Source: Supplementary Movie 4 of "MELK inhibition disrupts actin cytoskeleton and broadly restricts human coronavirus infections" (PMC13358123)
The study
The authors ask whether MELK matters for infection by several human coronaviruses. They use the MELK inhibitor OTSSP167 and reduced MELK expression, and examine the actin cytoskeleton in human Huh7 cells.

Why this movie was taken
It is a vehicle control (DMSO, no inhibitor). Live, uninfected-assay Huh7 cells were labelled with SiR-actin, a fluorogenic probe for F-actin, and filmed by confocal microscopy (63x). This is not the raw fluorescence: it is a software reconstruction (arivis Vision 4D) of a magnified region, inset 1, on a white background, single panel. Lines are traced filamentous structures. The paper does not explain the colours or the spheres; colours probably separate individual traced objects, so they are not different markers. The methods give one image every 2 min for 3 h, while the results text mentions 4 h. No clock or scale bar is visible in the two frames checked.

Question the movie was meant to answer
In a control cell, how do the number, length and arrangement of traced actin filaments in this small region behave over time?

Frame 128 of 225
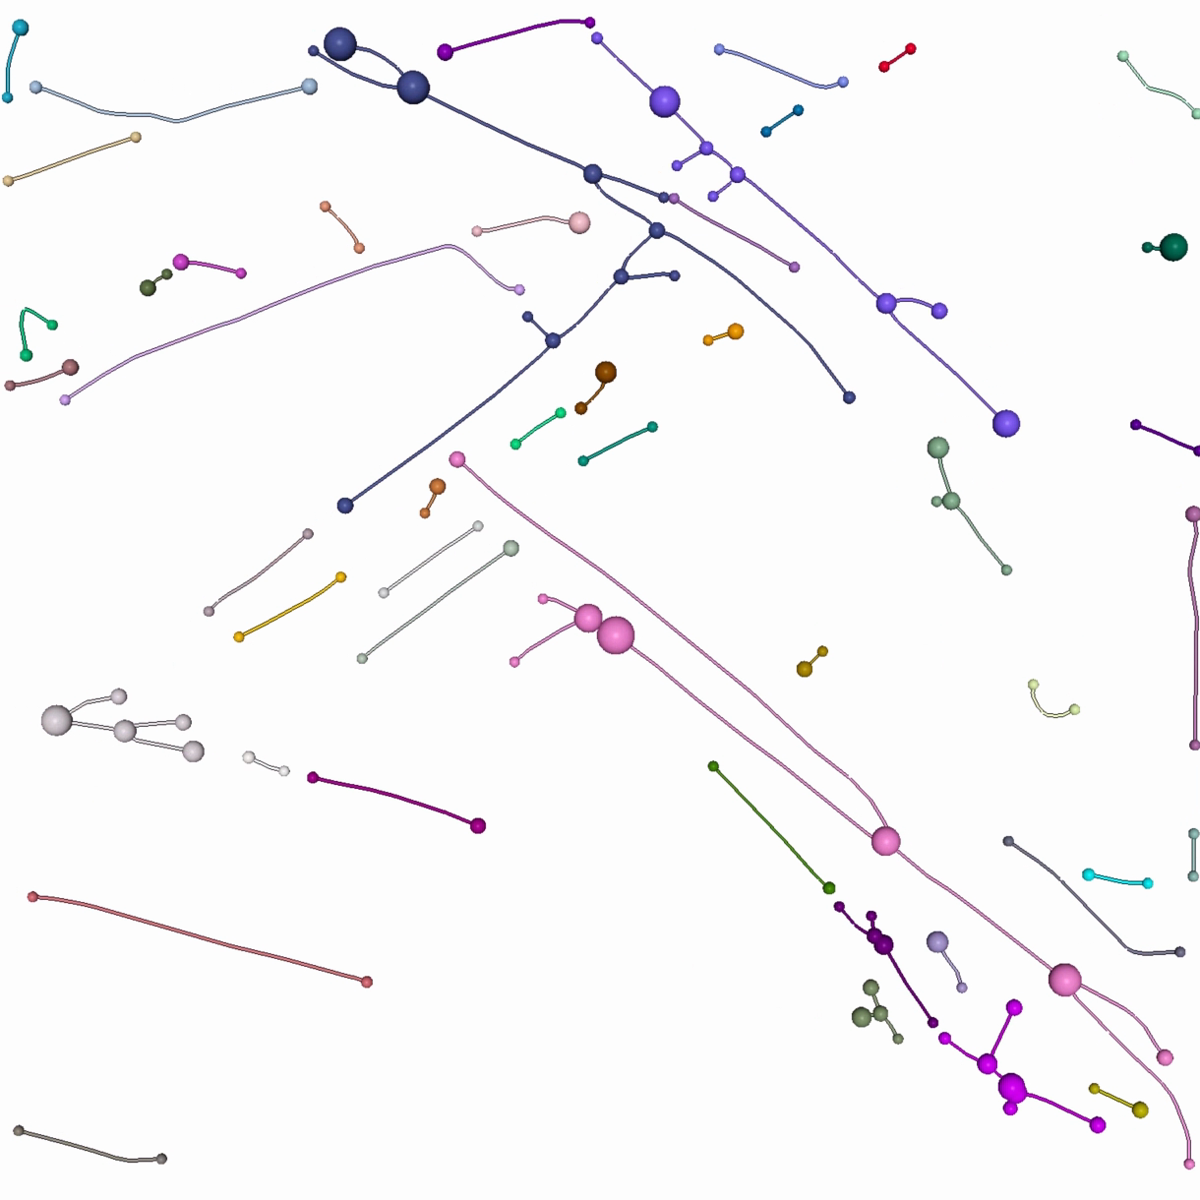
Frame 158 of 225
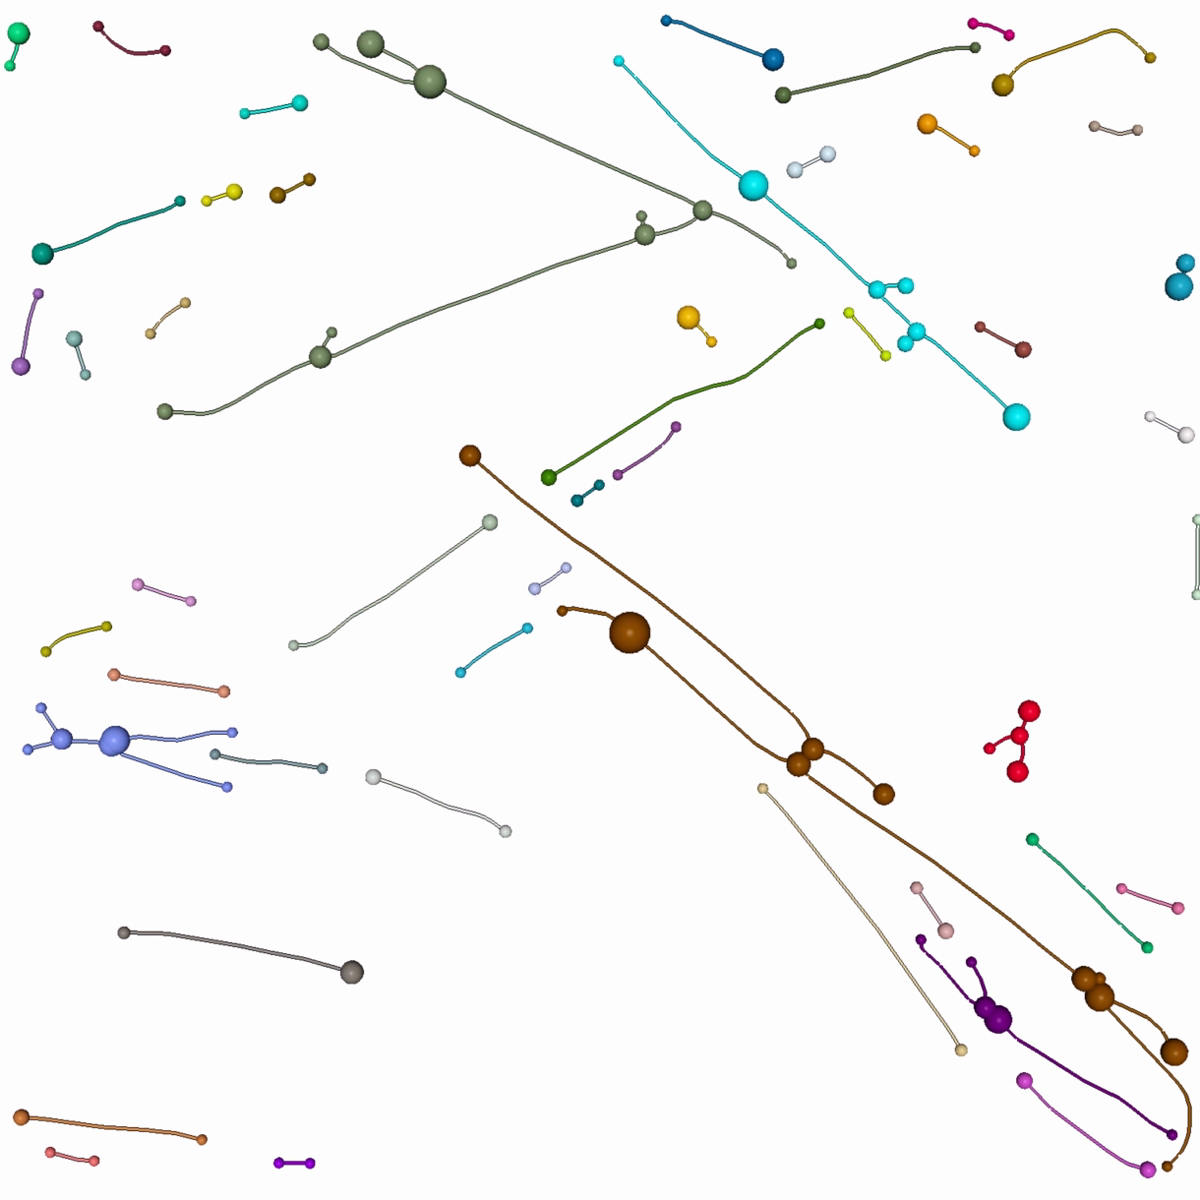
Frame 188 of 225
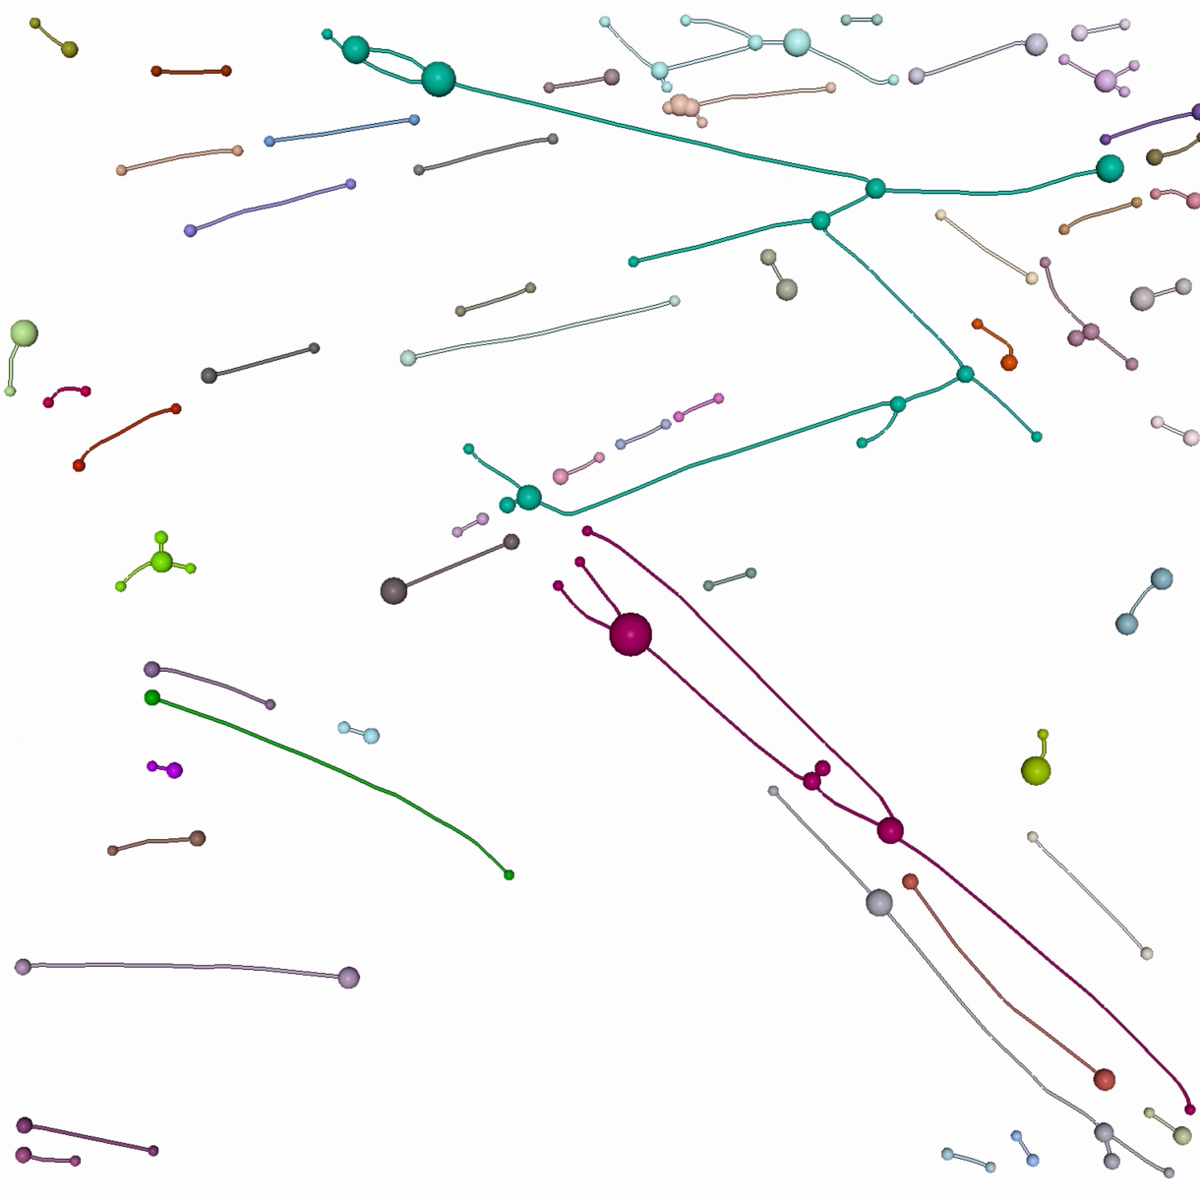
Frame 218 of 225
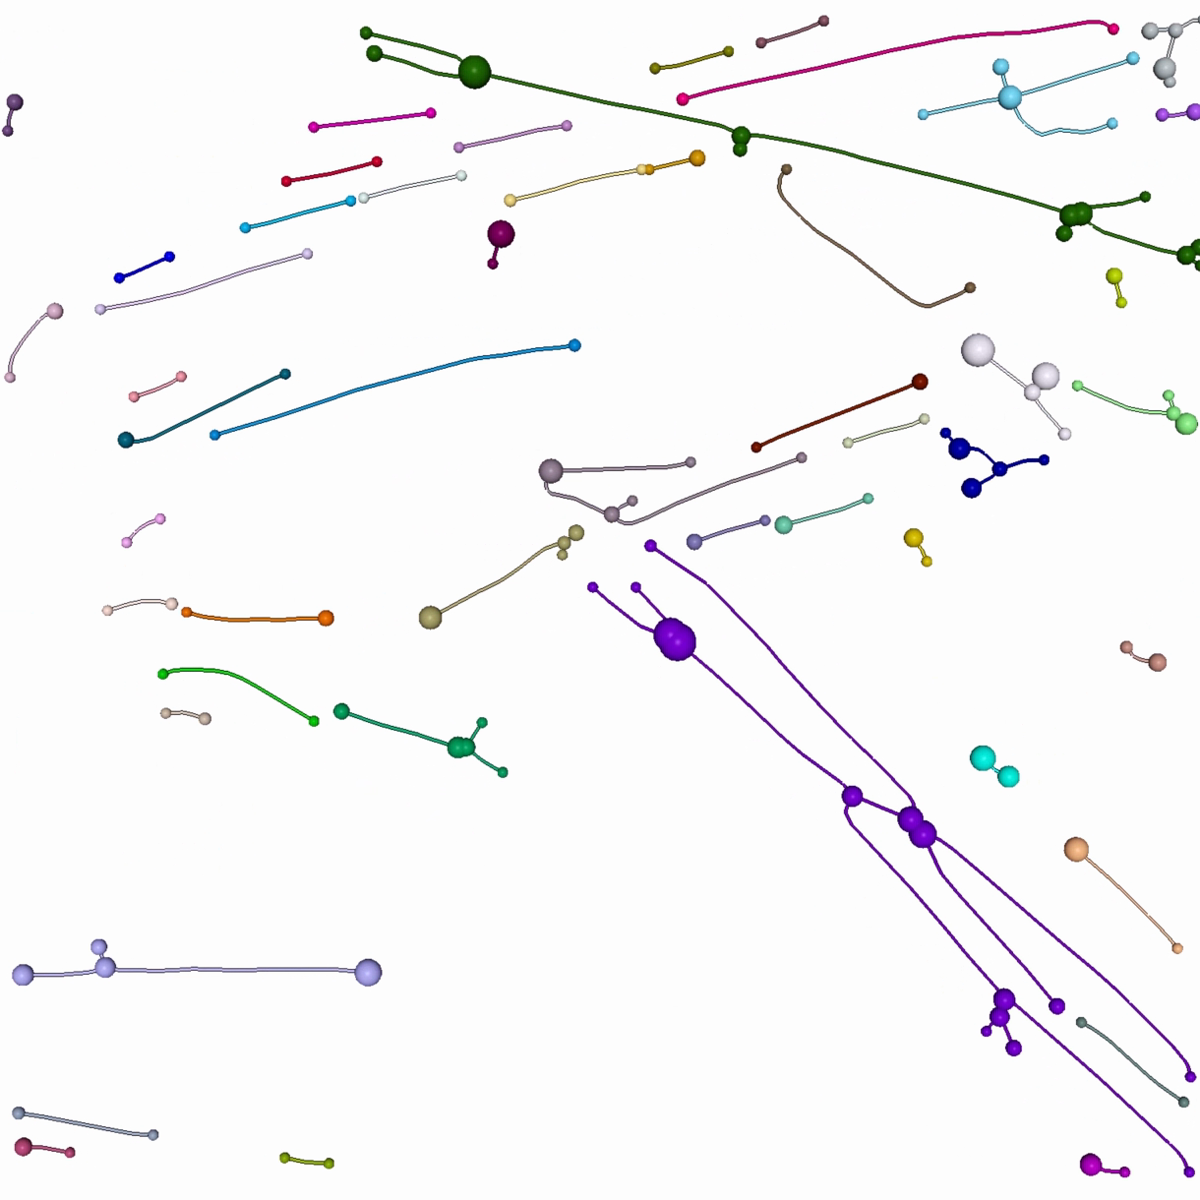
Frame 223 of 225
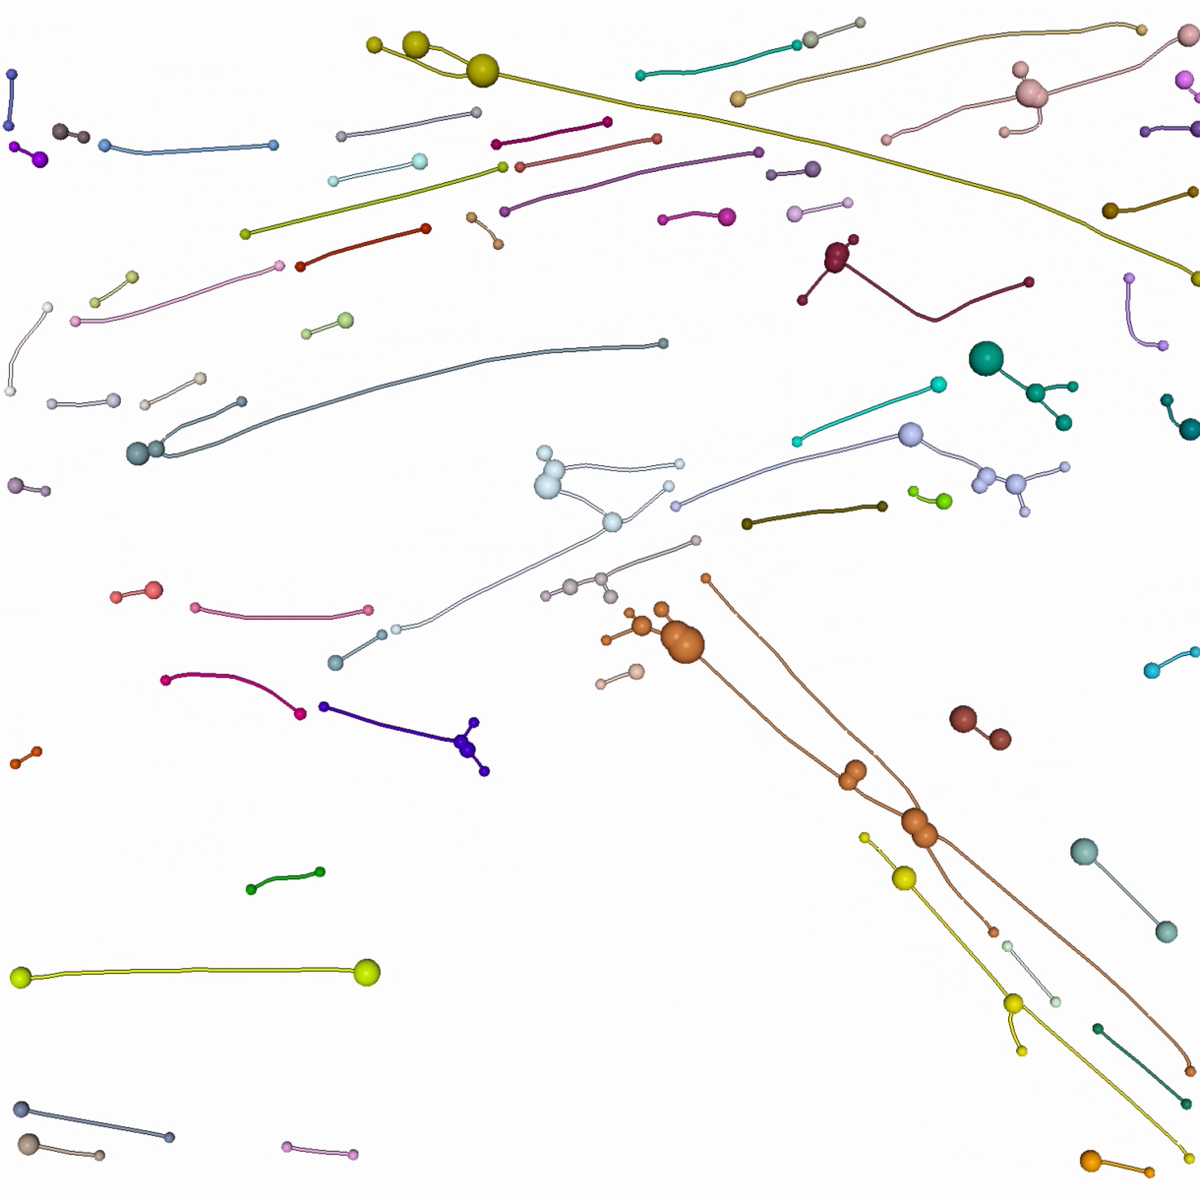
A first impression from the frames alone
Fibres on opposite slopes turn toward one shared axis while the central pair does not. The upper bundle becomes shallower by about 11° around a nearly fixed outer end, the oblique bundle turns about 10° the opposite way, and the neighbouring cell's lowest fibre flattens by about 15° around its fixed inner end. All three approach a similar axis across the region. The lower strand of the central pair keeps its angle, so the originally near-parallel upper and central bundles splay into a wedge. Opposite rotations toward one axis are what local stretching along that axis, or compression across it, would produce. Rigid rotation or drift cannot do this. The unresponsive central pair suggests a boundary between a deforming region and a strongly anchored or stiff bundle. The far-side fibre may have been rebuilt rather than turned, so the shared cause is inference.

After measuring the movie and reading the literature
Actin bundles turn without matching regional strain
In one small region of control liver cells, three actin bundles really do turn by about 6 to 15 degrees, but their visible end points hardly move relative to one another, so the turns look like local reattachment and rebuilding rather than one stretch of the whole region.

Two limits first. Forces, adhesions, myosin and membranes were not imaged, so no cause is tested. And one test favours the first reader: the five measured fibre angles fit a single rotation-plus-strain in 8 of 8 time windows (R2 0.93-1.00, two degrees of freedom, permutation fraction 0.02-0.10). This is one region of one field.

The movie is a tracing, so I went to its raw fluorescence, Supplementary Movie 3, and placed it in whole-field Movie 1. The region is a junction of cells around a bare gap that narrows and changes shape.

The turns are real in 3 of 3 named bundles. Between about 112 and 175 min the upper bundle flattens from 23 to 10.5 degrees and the lowest far-side fibre from 14 to -1. The oblique bundle turns 5-9 degrees the other way. The tracing independently confirms the lowest fibre. Final directions still span about 36 degrees, so the shared axis is only approached. One central strand keeps its angle; the other steepens.

The decisive test was whether the region deforms enough. The angle fit needs principal strains near 0.47. Eight tracked bundle ends and landmarks show only about 0.04, which would turn the fibres by about 1 degree; the separation of the two main anchors stays at 331 pixels. Uniform strain of the region therefore does not explain the turns. Contraction of the network between fixed anchors, not seen by these landmarks, remains possible.

I had first relied on a neighbouring fan fibre turning the opposite way. It steepens from about 13 to 26 degrees while the lowest fibre flattens, but falls back later, swaps strands, and fits the common tensor in one window. It is supporting evidence at most.

Each main turn has a local event. The upper bundle flattens fastest as the edge cable joined to it fades. The lowest fibre dims, its outer end retreats, and it strengthens again along a flatter line with its inner end kept. Drift is translational and mostly early. I infer pivoting with exchange and rebuilding of attachments.

The source paper plots only total length and intensity; Fig. 4d skips 60-180 min, and Supplementary Fig. 7 concerns fixed cells. The nearest work opened, PMC4714978, already shows fusion, alignment and selective disassembly of stress fibres; PMC4309897 shows actin reorganisation around closing gaps. Two other insets did not establish common-axis convergence. This is an ordinary case of stress-fibre remodelling.

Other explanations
1. One uniform local strain plus rotation (about 6%). For: the five-angle fits above. Against: anchor strain roughly ten times too small; upper bundle began turning after about 70 min while the lowest fibre was still until about 100 min. The neighbouring fan fibre weakens the fit for windows starting at 97 or 107 min (R2 0.19-0.38), but not for 126-156 min (R2 0.94), where its change was -2 deg; I no longer treat it as decisive.
2. Non-uniform contraction of the actin network between fixed anchors (about 15%). Cannot be excluded: landmarks are mainly bundle ends and thick bundles, and may be substrate-fixed. One interior punctum was lost by tracking (correlation 0.41-0.43) and excluded.
3. Gap narrowing as common upstream driver. Compatible with the best explanation. The three turns overlap at about 115-155 min; causality untested, no field with a stable gap.
4. Different fibres traced in turn as the whole explanation (about 4%). Raw and traced angles agree, but strand exchange contributes, most in the oblique bundle and fan.
5. Drift or rigid rotation (under 1%). Opposite turns exclude it.
6. Boundary with a stiff central pair: not needed; 1 of 2 strands steepens and stiffness is unmeasured.

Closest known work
PMC4714978 (opened), nearest: stress-fibre precursors fuse, distal adhesions align, and low-tension fibres disassemble. Same: live anchored bundles merging, realigning, dissolving. Differs: U2OS cells, transverse arcs, traction and molecular data; no gap.
PMC4309897 (opened): actin reorganises at large scale tangentially to closing epithelial gaps. Same: actin reorganisation around a narrowing gap. Differs: HaCaT sheets over patterned non-adherent areas; no individual fibre angles in passages read.
PMC8432882 (opened): fibre-orientation software; no matching result in passages read.
PMC7877910 (abstract opening only): stress-fibre formation by coalescence and from the cortex.
PMC3495948, PMC3675090 (abstract openings only): reorientation under imposed cyclic stretch.
Left as new: only this instance, with a comparison of bundle turns against anchor displacement in Huh7 cells, n = 1 region.

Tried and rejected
My first counterargument, an oppositely turning fan fibre, used angles not matched in time (12 to 22 deg). Matched windows give changes from -2 to +16 deg and R2 with six fibres from 0.19 to 0.94, so the claim was narrowed. A fixed-window fit of that fibre gave about 25-29 deg before 126 min and no upward trend, and the box orientation showed no clean net turn; both went against it. A loose ridge tracker jumped between strands. One punctum was dropped from landmark tracking; the affine fit residual is 5.7-5.8 px, so motion is partly non-affine. One script failed on a label and was rerun. Movie 5 right-hand fibre fit had falling scores and is not used.

